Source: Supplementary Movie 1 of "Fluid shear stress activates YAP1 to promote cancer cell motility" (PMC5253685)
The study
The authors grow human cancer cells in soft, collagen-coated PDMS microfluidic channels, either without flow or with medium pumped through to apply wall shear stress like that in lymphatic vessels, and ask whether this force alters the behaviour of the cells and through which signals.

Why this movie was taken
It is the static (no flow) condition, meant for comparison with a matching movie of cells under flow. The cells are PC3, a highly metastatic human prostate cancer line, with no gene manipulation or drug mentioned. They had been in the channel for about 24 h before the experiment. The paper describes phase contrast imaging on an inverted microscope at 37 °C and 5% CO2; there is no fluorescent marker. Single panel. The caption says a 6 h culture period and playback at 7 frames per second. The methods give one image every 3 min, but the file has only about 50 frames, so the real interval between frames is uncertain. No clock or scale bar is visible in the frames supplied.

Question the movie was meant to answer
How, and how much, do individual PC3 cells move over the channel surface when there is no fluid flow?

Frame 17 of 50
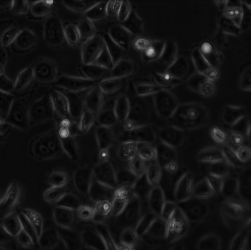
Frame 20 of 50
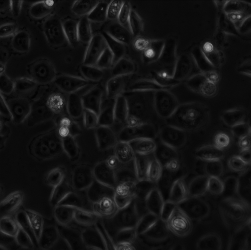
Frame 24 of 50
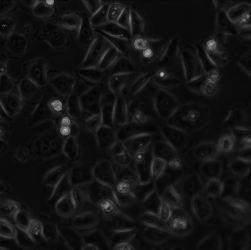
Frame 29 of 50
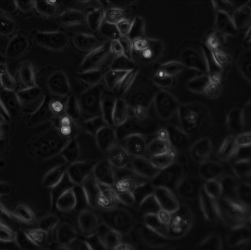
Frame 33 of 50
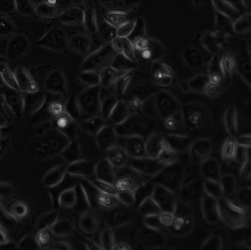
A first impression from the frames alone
Whole-cell collapse with surface lobes, a long rounded phase, then apparent respreading. Seen: a flat elongated cell at 17 is a knobbly refractile ball by 19, compact at 24-26, smooth and ring-like around 27-31, then dimmer and broader, with a thin process at 33-36 and a broad granular triangular form at 40-45. No division is seen. Inference: a blebbing collapse that reverses would resemble recovery from an aborted death programme or from severe hypercontraction. The cell lies next to a cluster of probably dying bodies, so a local signal or mechanical pull is possible. Overgrowth or engulfment by a neighbour is the main alternative.

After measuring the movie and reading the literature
Dying cancer cell only seems to flatten again
In one movie, a single prostate cancer cell suddenly shrinks into a bubbling ball as dying cells do, and its later "recovery" looks more like a fading remnant with a neighbouring cell around or under it than a cell coming back to life.

What cannot be tested comes first: there is no nuclear, membrane or caspase label, and the claim rests on one cell in one movie. Death, nuclear identity and engulfment are therefore inferred.

The collapse is real. A flat PC3 cell present from frame 1 narrows at 17 and is a bright blebbing ball at 18; blebbing lasts to about 22, then the ball compacts. Summed brightness rises from about 1,700 to 9,800, with no splice and sub-pixel drift. A search for sudden brightening, inspected at its largest sites, found in-place collapse of an attached cell at 1 of 6 sites here and 2 of 8 in the flow movie; the rest were floating bodies or passing clumps. Neither flow cell respreads, but 11 and 2 frames of follow-up are too few to test this.

The later dimming and wider outline are also real; recovery is not supported. A smooth sphere in the same movie shows what flattening does: its signal falls from 9,386 to 1,253 in five frames. The candidate falls only from 9,375 to about 7,300 in 26 frames, keeps a round granular core, and never returns to the dark flat state. Its widest footprint matches the blebbing stage.

A neighbour probably supplies the extra outline. Thin cell edges flank the adjacent bright pair at 26-30; at 31-33 an arc forms round the upper body, the pair moves, and the arc becomes the "thin process". A second granular remnant stays round until a crawling cell slides under it at 38-44, then becomes pointed, and its bright pixels fall from 114 to about 40. So overlap can mimic respreading, in the one case available.

Some measurements do not fit neatly. The target dims more, and more slowly, than this look-alike, which suggests that loss of refractility by the remnant also contributes. Most of the wider outline persists at 49-50. The dark ringed centre could be read as a nucleus.

The paper's figures and supplements that I viewed use static cells for speeds, tracks, blots and stained images, and none shows such an event. Engulfment of dead neighbours by cancer cells is known, and recovery after blebbing is known when a stimulus is removed. Nothing is left as new beyond one unlabelled example.

I put ordinary death with neighbour overlap and/or secondary necrosis at 75%, and partial recovery at 13%. A nuclear label with a membrane dye would decide.

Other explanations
1. Partial recovery from aborted apoptosis (anastasis) or reversed hypercontraction. For: wider outline, process, persistent dark centre, steady dimming. Against: never phase-dark, core stays round, process continuous with the contour beside the adjacent ball. Incomplete recovery after frame 50 not excluded. About 0.13.
2. Secondary necrosis alone. For: slow dimming, granular texture, ringed core; fits the target's greater dimming. Against: does not by itself give the straight process or the ball's movement. About 0.20 (inside the 0.75).
3. Mitotic rounding with failed division. Against: violent blebbing at onset, no plate or furrow seen. About 0.05.
4. Live entosis. Against: blebbing entry rather than smooth rounding. About 0.04.
5. Focus, drift or splice. Against: neighbouring ball stays sharp, drift below 1 px. About 0.01.
Remainder about 0.02, unknown. A trigger or pull from the adjacent cluster is untestable from one case.

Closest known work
Nearest to the preferred reading: PMC9818278 (opened). MCF-7 and MDA-MB-231 engulf heat-treated homotypic cells. Same: cancer cells taking up dead neighbours. Differs: breast lines, induced death, fixed labelled images; engulfment is proven there, not here.
PMC6695441 (opened): non-professional phagocytosis in 21 normal lines, cancer cells discussed.
Nearest to the first reader's idea: PMC6170572 (opened), anastasis review: cells regain shape after blebbing once an applied stimulus is removed; prostate cancer listed. PMC10329692 (opened): SH-SY5Y cells recover from blebbing after ethanol removal, but not after cytochrome c release. Both differ: applied and removed stimulus, markers, real recovery.
Abstracts only: PMC5216131 (secondary necrosis), PMC13181137 (prostate epithelium engulfing apoptotic neighbours).
Left as new: nothing beyond one unlabelled example in static PC3.

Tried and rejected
Threshold tracking merged remnant and bright ball from 31; replaced by masked tracking, itself undercounted at 31-32. Look-alike tracker jumped to the bright ball and was discarded; replaced by fixed windows. Flow event A tracker failed, re-seeded. Positive-control tracker lost the cell at 31, replaced by fixed windows. The earlier claim that the outline clearly shrinks at 49-50 is narrowed: 284 to 246-248 px is a modest fall. Matching the nucleus before and after was not possible at this resolution.

